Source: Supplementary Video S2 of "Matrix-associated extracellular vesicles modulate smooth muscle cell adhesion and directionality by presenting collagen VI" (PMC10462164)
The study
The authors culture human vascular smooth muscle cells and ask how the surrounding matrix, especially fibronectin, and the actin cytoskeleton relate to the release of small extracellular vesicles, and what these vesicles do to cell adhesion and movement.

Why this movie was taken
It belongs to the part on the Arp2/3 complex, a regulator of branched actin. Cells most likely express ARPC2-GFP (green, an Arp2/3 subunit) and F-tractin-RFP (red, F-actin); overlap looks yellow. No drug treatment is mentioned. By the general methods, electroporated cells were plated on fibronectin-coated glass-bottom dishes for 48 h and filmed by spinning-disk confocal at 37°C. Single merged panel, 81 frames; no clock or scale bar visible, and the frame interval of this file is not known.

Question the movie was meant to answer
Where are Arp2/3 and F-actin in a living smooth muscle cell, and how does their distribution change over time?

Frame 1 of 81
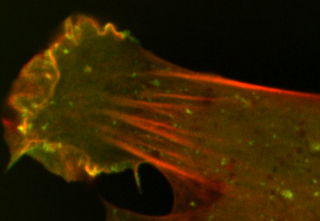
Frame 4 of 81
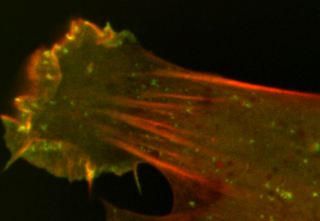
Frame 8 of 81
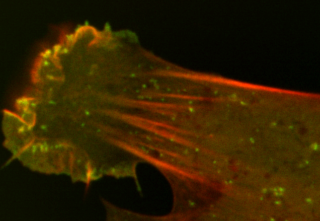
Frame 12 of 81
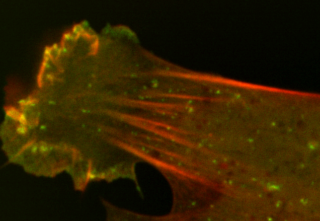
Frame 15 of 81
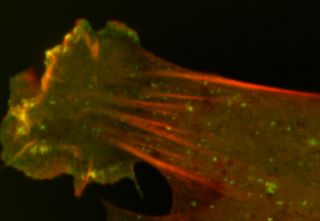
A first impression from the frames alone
Long-lived, stationary ARPC2 rod with almost no F-actin, oriented like an adhesion. Seen: a small elongated ARPC2-rich structure sits at nearly the same place in almost every sampled frame while the rim in front of it advances and collapses repeatedly. It carries little F-tractin and its long axis points roughly toward the front. It looks longest and clearest around frames 53-65, during and after the large lobe's collapse, then fades and divides into two dots by 77-81. A rounder ARPC2 spot nearer the rim is also fixed in frames 1-22, then is lost. Established: Arp2/3 subunits can bind adhesion proteins such as vinculin and FAK, and mature adhesions are stationary, elongated and radially aligned. Inference: this may be Arp2/3 subunits held at an adhesion or on a substrate-tethered membrane, without forming dense branched actin. That differs from the mobile endosomal spots in the body. Lengthening during collapse could reflect load.

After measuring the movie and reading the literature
One fixed Arp2/3 rod brightens during edge retraction
In one smooth muscle cell, one small rod rich in a branched-actin protein stayed at the same place throughout the movie, and its brightness peaked near each of four pull-backs of the cell edge in front of it, though three other fixed spots did not clearly do this.

No marker, drug, TIRF or second ARPC2 movie is available, so what this structure is, and why it changes, cannot be tested here. What can be seen is one rod in one cell.

At the front of this smooth muscle cell, behind a rim that repeatedly protrudes and folds back, sits a short ARPC2-rich rod. It stands above background in all 81 frames, and one track follows it for 70 frames with a net shift of 2 pixels. F-actin texture beside it moves inward at about 0.5-1 pixel per frame. Something probably anchors it (inference). Fig S2A shows the same cell with a scale bar: width is about 0.33 um, near the optical limit, and length 0.55-1.2 um.

Three parts of the first description change. The rod is not nearly free of F-actin: its F-tractin to ARPC2 contrast, about 0.3, lies within the range of the moving body spots (median 0.38). It is not alone: three other lamella spots are equally fixed. The rim-side spot fades, but a spot returns nearby from about frame 53. The split into two dots begins by about frame 61.

The rod's ARPC2 peaks near four of four retractions of the edge straight ahead (rho 0.72 at zero lag). This survives four edge thresholds, each half of the movie and detrending, and exceeds every decoy position (best 0.65).

Much speaks against a general rule. The other three fixed spots do not clearly follow their edge (rho -0.35 to 0.17, two with heavily clipped edges). By the measure used for them, the rod itself scores 0.61. The first re-advance dims the rod only slightly and late; the order of rod and edge peaks varies; the rod stays long into the last re-advance and brightens again in the final frames. The edge leaves the field at times, several sectors were scanned, and local thickness or height could contribute.

A focal complex or small adhesion (about 40%) fits the fixity and radial shape; vinculin binds Arp2/3, and smooth muscle yields vinculin-Arp2/3 hybrids. Extension toward the rim and two dots fit it less well. A clathrin plaque with Arp2/3 actin (about 30%) fits nearly as well. A docked endosome is less likely, although one body track was as still.

The paper reports moving Arp2/3 spots and the lamellipodial scaffold, not this structure. The nearest paper opened, PMC5651867, already places Arp2/3 at nascent adhesions. What remains new is one lamella rod whose ARPC2 follows edge retraction. Deciding test: TIRF of ARPC2 with paxillin and clathrin through edge cycles, with and without blebbistatin.

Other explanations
(a) Clathrin plaque or cluster of coated pits with N-WASP/Arp2/3 actin, about 30%. For: plaques are substrate-attached and carry N-WASP and F-actin; near-diffraction width; two dots; R/G like body spots. Against: radial rod shape is not specific; no clathrin marker, so untested. (b) Docked endosome, MVB or tubule with an actin coat, about 17%. For: same R/G; 6 of 225 body tracks last 40 frames or more. Against: most long body tracks wander more (SD up to 3.6 px), though one (206,298; 37 frames, net 1 px) is as still as the rod. (c) Groove, retraction fibre or matrix debris trapping membrane, about 8%. For: fixity. Against: brightness varies nearly threefold. (d) Imaging artefact as cause of the rod or its brightness changes, about 5%: mean intensity, stress-fibre contrast (rho 0.10) and body contrast (0.13) do not follow it, but local lamella thickness or height near the coverslip during retraction was not measurable and could give part of the edge coupling. Red bleed-through cannot be excluded and would lower the true F-actin. Stage drift was not measured separately.

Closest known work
Nearest opened: PMC5651867: mCherry-Arp2/3 (an Arp3 construct) and vinculin gather at nascent adhesions at the edge and in filopodia. Same: Arp2/3 at an adhesion-like site. Left as new: a lasting rod back in the lamella, without myosin X overexpression, whose brightness follows edge retraction (1 structure). PMC11568829 (opened): direct vinculin-Arp2/3 binding; hybrid complexes from chicken smooth muscle lack ARPC1, ARPC4 and ARPC5 (ARPC2 not listed as lacking); its ARPC2 localisation is at cell-cell junctions. PMC2535565 (opened): adhesions nearly still while lamellar actin flows; new adhesions form in advance and retraction alike, which does not favour a retraction rule; no Arp2/3 at adhesions in the passages read. PMC5511353 (opened): clathrin plaques regulated by N-WASP/Arp2/3; main rival, no edge coupling in the passages read. PMC4167701 (abstract only): beta3-integrin filopodia adhesions mature with local lamellipodium advance-retraction cycles; closest to the coupling, but integrin. PMC3206032 (abstract only): integrin engagement after moving ventral F-actin waves.

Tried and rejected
Repeated frames, bleaching and gross focus change as causes: not supported. Nearly F-actin-free scaffold: not supported, R/G like body spots. Uniqueness: rejected, four fixed lamella spots. General rule that fixed spots follow their edge sector: not supported (rho -0.35 to 0.43 for the other four positions tested). Permanent loss of the rim-side spot: not supported. Fixed time order between edge and rod: not found. Gaussian fits of the first frames hit neighbouring signal and were not used; rod-end traces after frame 70 follow only the front dot and were not read as shortening. Absolute time: not recoverable; flow of about 0.1 um/frame suggests an interval of seconds, so 'long-lived' may mean only minutes (inference).

